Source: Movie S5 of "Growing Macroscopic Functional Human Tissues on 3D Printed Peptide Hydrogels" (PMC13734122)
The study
The authors 3D print scaffolds from a self-assembling peptide hydrogel (K2), grow human pluripotent stem cell-derived heart and neural cells on them, and examine how the cells organise and function.

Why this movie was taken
It is the no-scaffold comparison for the cardiac experiments. Cardiomyocytes differentiated from human pluripotent stem cells are filmed on ordinary tissue culture plastic after conversion, for comparison with the same cell type on printed hydrogels. Single panel, apparently transmitted light; no fluorescent marker is stated for this movie, and the overall green tint does not appear to be a reporter. No stimulus or drug is mentioned. Cell line, age of culture, frame interval, playback speed, magnification and scale are not given, and no clock or scale bar is visible in the frames shown.

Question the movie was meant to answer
What movement, if any, do the cells on plastic show, and how does it compare between different parts of the field over time?

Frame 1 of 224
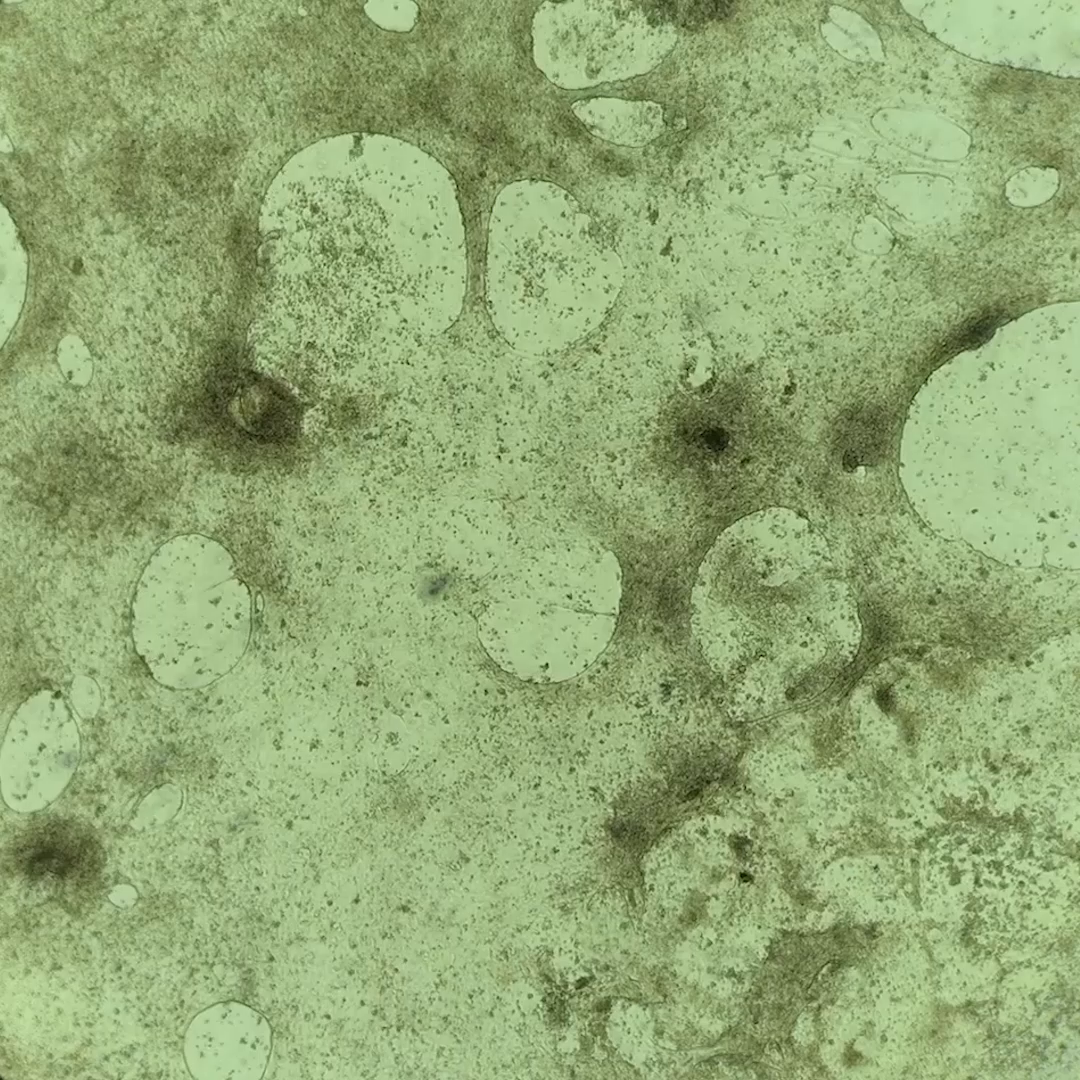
Cardiomyocytes made from human pluripotent stem cells have grown on plain plastic into a continuous sheet of uneven thickness. In such cultures generally, some cells fire spontaneously, depolarisation passes to neighbours through gap junctions, and calcium entry triggers further release from the sarcoplasmic reticulum, so that sarcomeres shorten and adherens junctions and desmosomes pass the pull across the sheet. Differentiation also usually leaves non-myocytes, such as fibroblast-like cells, which this unlabelled view cannot tell apart.

The sheet is densest in dark patches and ridges, where cells are probably piled in layers that absorb and scatter more light. Between them it thins and opens into rounded, cell-poor gaps with smooth edges. Those taut, curved margins suggest that the tissue carries tension and has pulled back from the plastic, although incomplete attachment or cell loss could also leave holes. Dark specks scattered over the sheet and inside the gaps are probably dead cells and debris, and the tissue next to the largest gap's lower side is ragged and patchy, perhaps degenerating or detaching.

One still frame cannot show whether anything contracts. The movie will test whether dense regions, thin regions and gap edges move, and whether they do so together, as an electrically coupled sheet should.

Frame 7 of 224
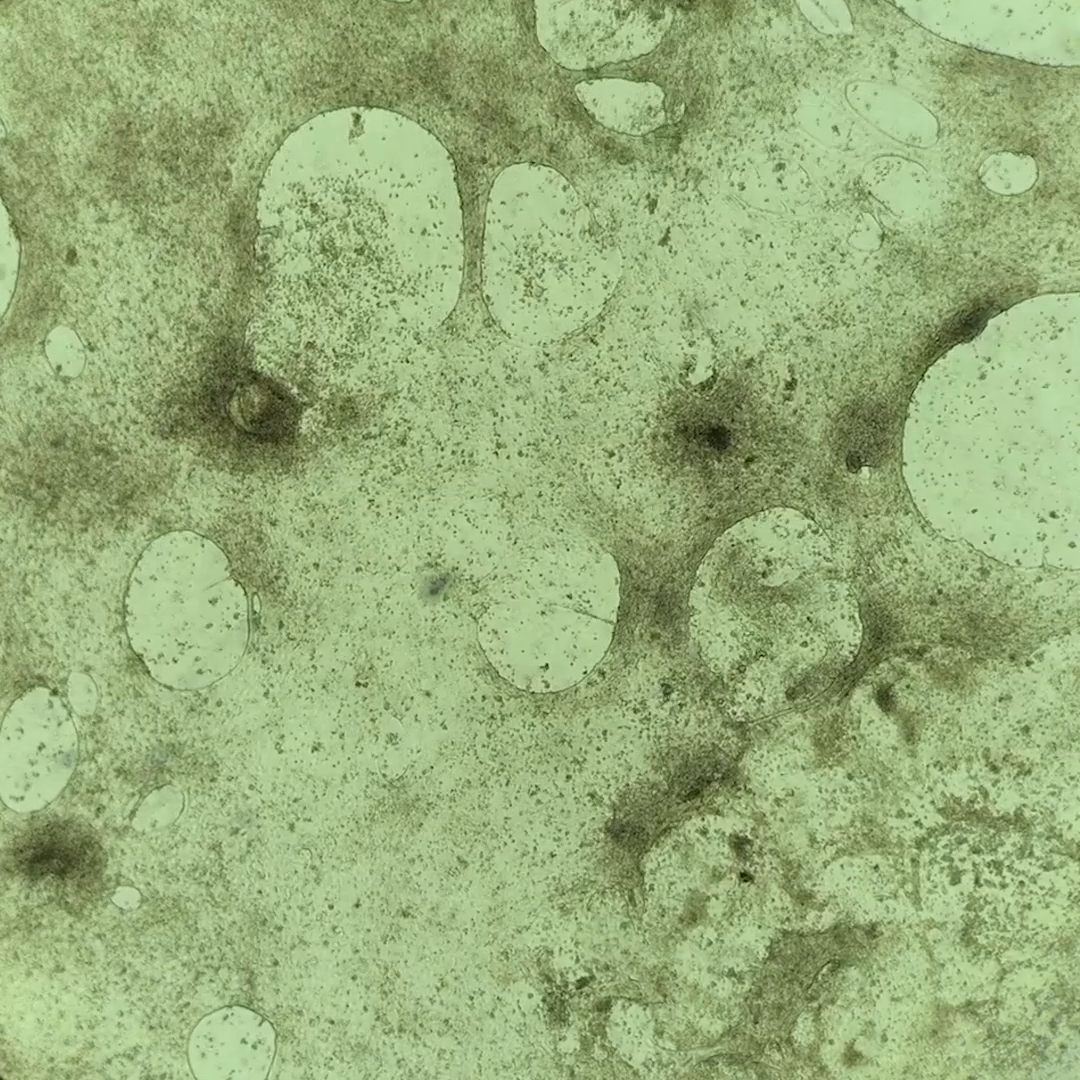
The cardiomyocyte sheet is mechanically active, and this is probably one phase of a spontaneous beat. The tissue along the upper side slides away from the middle of the field, so the large upper-left gap lengthens: its upper edge travels outward while its lower end stays fixed beside the dense knot. The far-left tissue also slides outward, away from that knot, by less than half as much. The left side moves fastest at the start and then slows, whereas the right side starts late and is still speeding up, its small upper gaps shifting both outward and toward the midline.

Stage drift cannot explain this, because the dense knots and the ragged lower-right tissue hardly move, and most debris within the gap stays put as the rim passes. The lower rim of the central gap shifts a little the opposite way. Probably the left knot is firmly anchored and the upper sheet is loosely attached, so it is displaced most.

Whether this is active shortening or elastic recoil from an earlier contraction is still unclear. Moving tissue may also be dragged passively by neighbours; a return stroke would support beating.

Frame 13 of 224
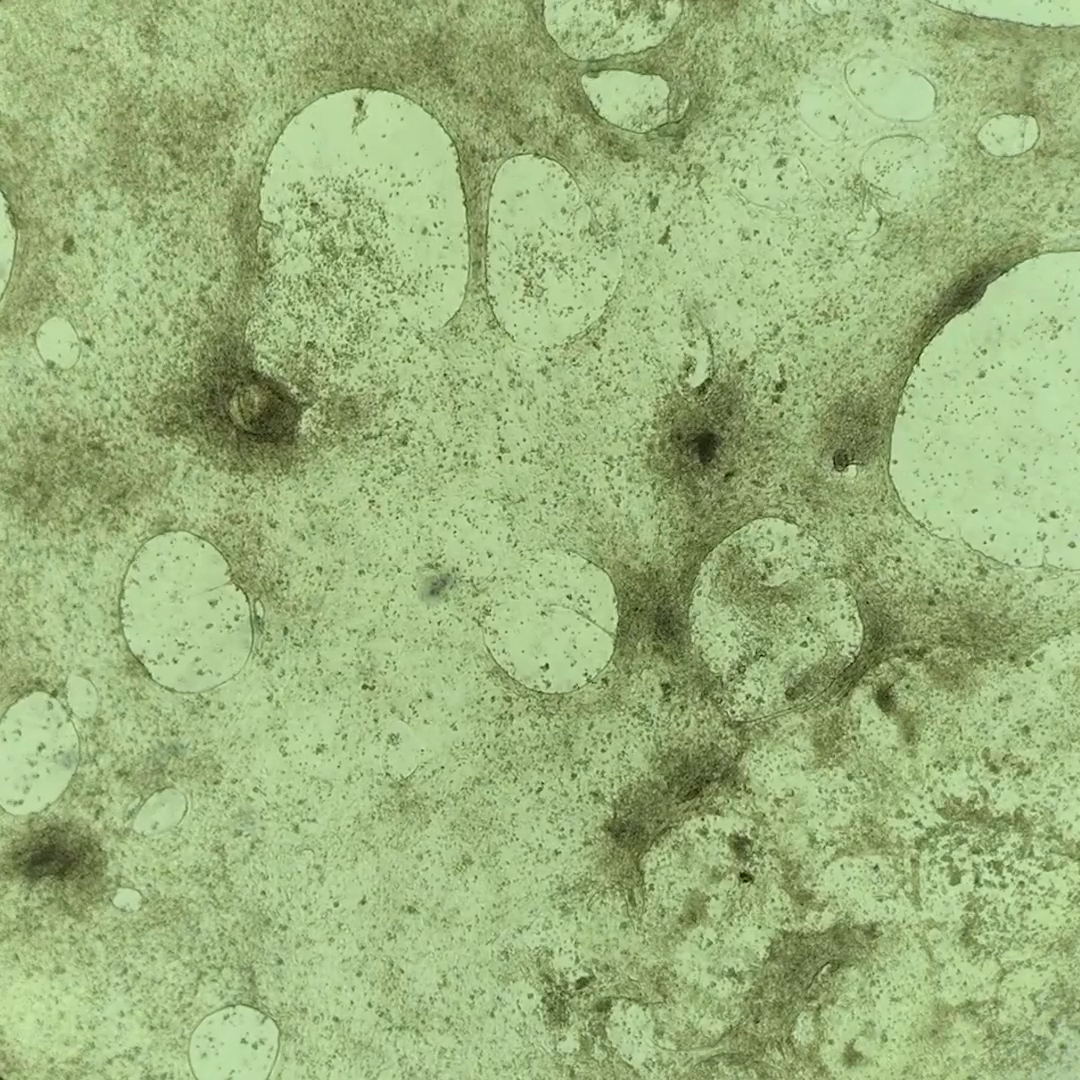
The sheet deforms further in the same direction, now most strongly on the right. Its upper tissue slides toward the upper border, carrying the small gaps there along and enlarging the big right-hand gap, whose upper rim rises while its lower rim stays put. The shift speeds up, then nearly stops by the end, as expected near the peak of a stroke; the upper-left gap's rim moves less, and the far-left tissue keeps sliding outward.

The right-hand dense knot, almost still until now, and the tissue beside it move the opposite way, toward the midline and slightly down, and a crescent-shaped gap above the knot lengthens. The left knot still looks anchored. The central gap shrinks slightly as its upper and side rims close in.

The tissue between the upper sheet and the right-hand knot is therefore being stretched, perhaps passively, by shortening regions on either side. Recoil could look similar, and no return stroke has appeared. The ragged lower-right tissue remains still, so it is probably non-contractile, uncoupled or firmly attached.

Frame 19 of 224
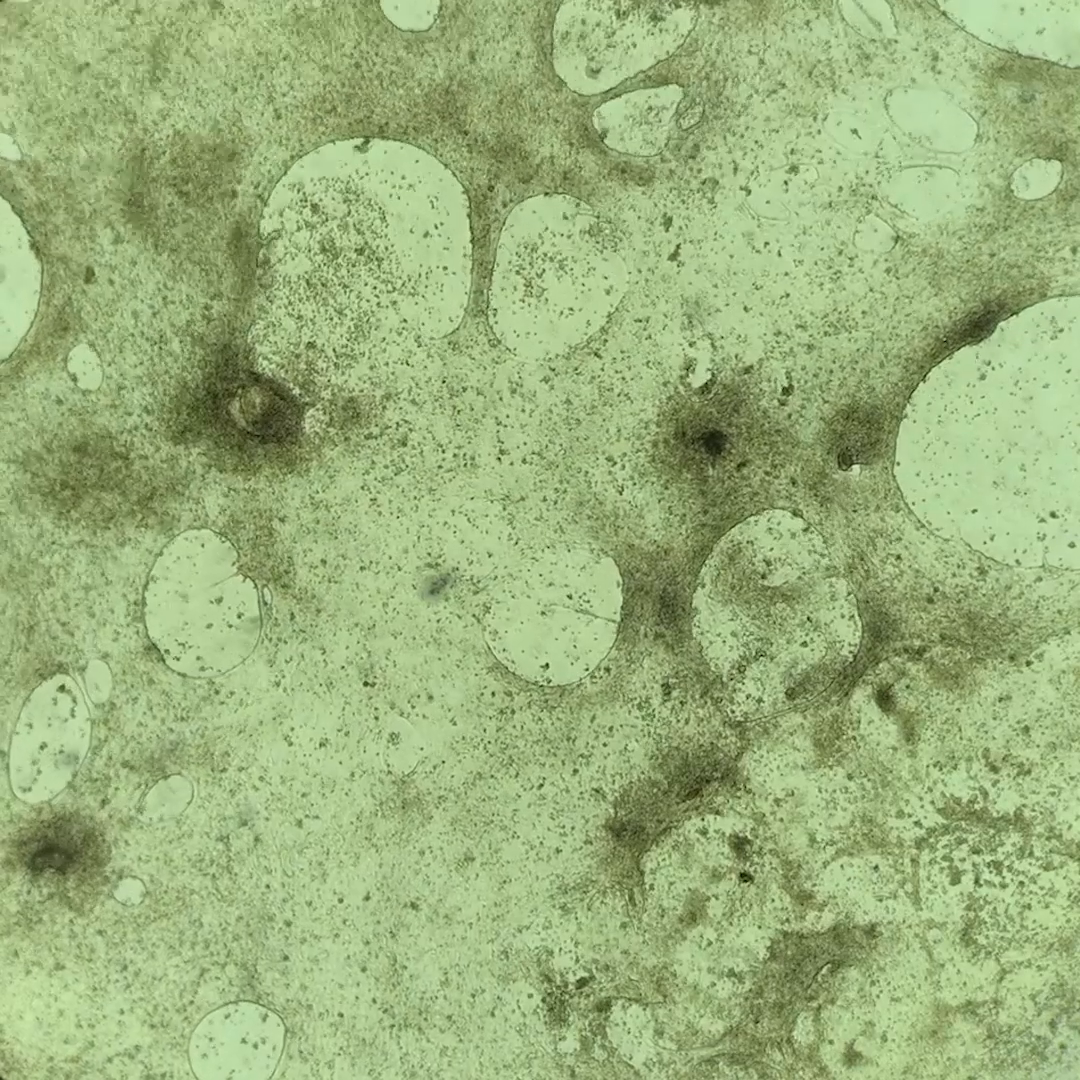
The sheet has now reversed, giving the return stroke that spontaneous beating predicts. After a brief near-pause, the upper tissue slides back toward the middle, shortening both the upper-left and big right-hand gaps from above. The right-hand knot also shifts back, away from the midline, and its crescent gap closes up. The big right-hand gap's rim moves first and is slowing by the end, while the upper-left rim starts about two frames later and is still descending. This lag may reflect conduction across the sheet, or differences in stiffness and anchorage.

The far-left tissue, which had slid outward with the upper sheet, also reverses: its gaps creep and then jump toward the fixed left knot, passing the positions they held at the start, and the dense patch beside the knot darkens. Such fast compaction suggests that the cardiomyocytes there are shortening, so this inward phase may not be simple relaxation. Without a calcium signal, contraction and recoil cannot be assigned firmly, and different regions may be in opposite phases. The ragged lower-right tissue still does not move.

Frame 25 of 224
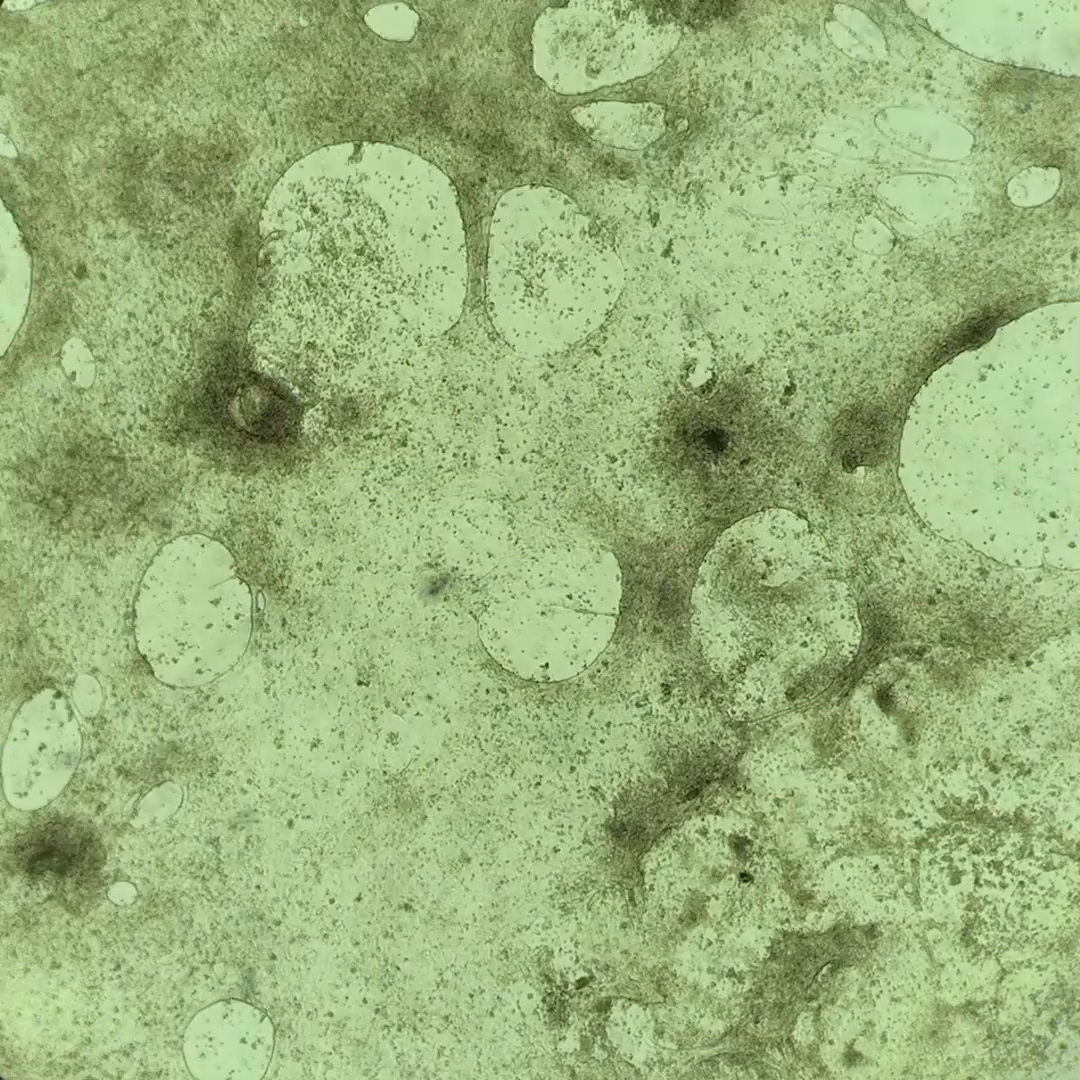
The inward phase peaks and the left side of the sheet is only beginning to let go, as cardiomyocytes passing from contraction into relaxation would. The rim over the upper-left gap finishes its drop, reaches its lowest point around frame 22, and has climbed back about a fifth of its full stroke by the end. The far-left tissue reaches its most inward position at about the same time and then slides outward smoothly, away from the fixed left knot. The dense patch beside that knot is darkest through this turning point and has barely started to pale. This supports the guess that its cells are compacted by active shortening; the slower outward slide is then probably relaxation, with stretched neighbours pulling the tissue back.

Meanwhile, the right-hand gap's upper rim has settled at its innermost position, the right-hand knot is back where it was at frame 1, and the tissue along the upper border right of the middle continues inward, flattening the small gaps there. The right side is therefore at rest or fully returned while the left is still turning around, through conduction delay or uneven stiffness and anchorage. The ragged lower-right tissue stays still.

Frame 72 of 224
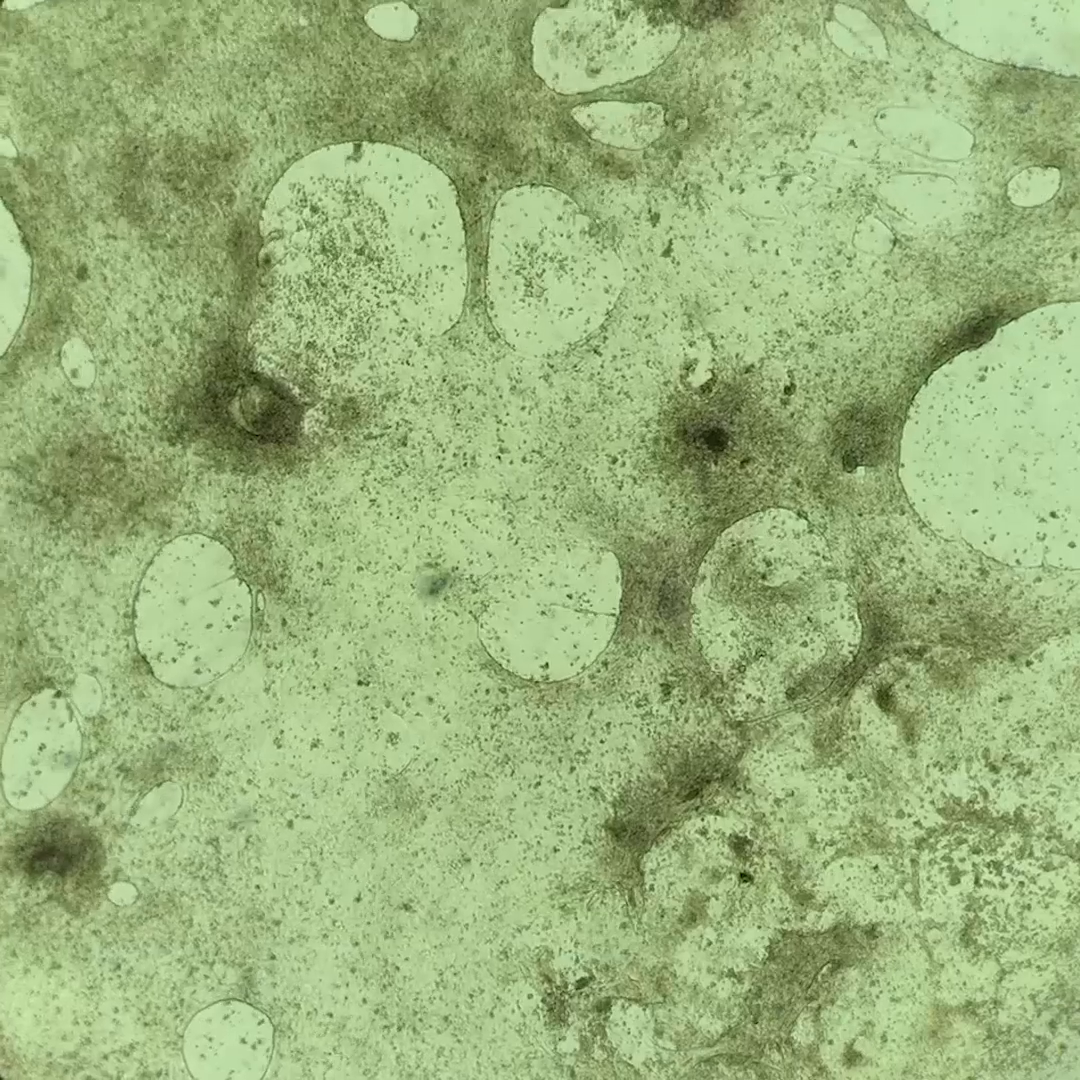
The cardiomyocyte sheet keeps beating with the same regional order, roughly two cycles on. The upper-left gap's rim slides outward first; the big right-hand gap's rim follows, and late in its rise the right-hand knot moves toward the midline. That side then reverses, and about two frames afterward the upper-left rim drops and the far-left tissue swings inward. Such fixed lags fit one electrically coupled rhythm with conduction delay, though uneven stiffness could contribute and independent pacemakers with similar rates are not excluded.

The upper-left rim makes most of its drop in about four frames but needs about twelve to climb. In cardiomyocytes generally, shortening is faster than relaxation, and the patch beside the left knot darkens again at the inward peak, so contraction probably drives this drop. Release of tissue beyond the border could also contribute.

At matching phase, gaps and knots regain nearly the same positions, so the sheet recovers elastically without visible tearing or net retraction. The ragged lower-right tissue stays still.

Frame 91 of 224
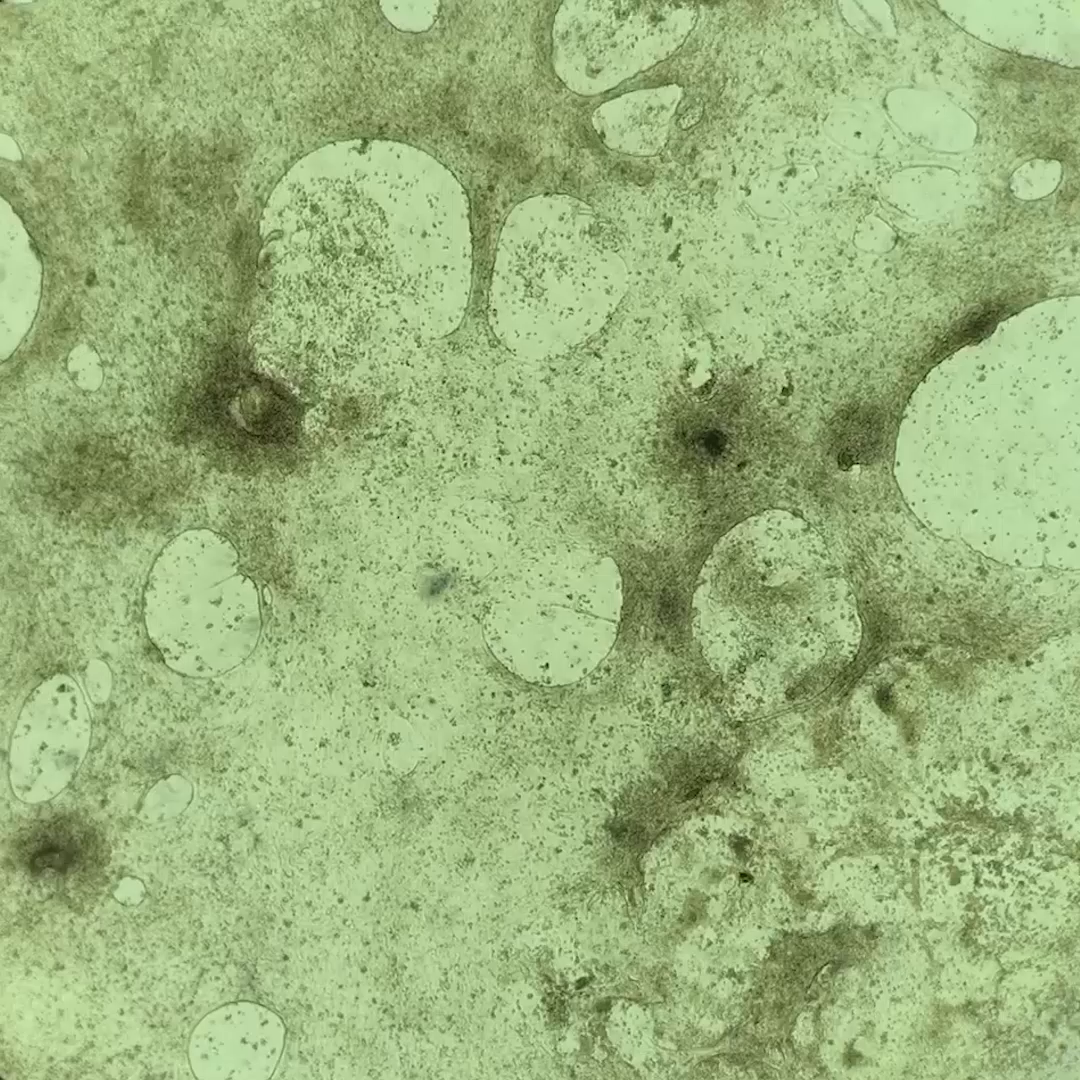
The cardiomyocyte sheet runs through most of another beat, with the order of regions unchanged and no sign of fatigue or tearing. The steps are now clearer. The upper-left gap's rim climbs quickly and slows while the big right-hand gap's upper rim is still at rest. The right rim then jumps outward, and as it nears its limit the upper-left rim rises a second time. The right-hand knot moves toward the midline only late in that jump. Last, the right rim falls back, and the upper-left rim begins its abrupt drop as the far-left tissue swings inward.

The upper-left climb is probably part relaxation and part passive drag, because its second step follows the right side's stroke. The right rim rises and falls at about the same speed, around five frames each way, so its speed alone does not show which direction is active. It rests inward for much of the cycle, however, so shortening tissue near or beyond the upper border probably pulls it outward. A right-to-left activation sequence would fit, but mechanical pulling could produce similar lags.

The far-left gaps sit further inward than in the previous frame, which reflects an earlier phase of the beat, not net retraction. The ragged lower-right tissue remains still.

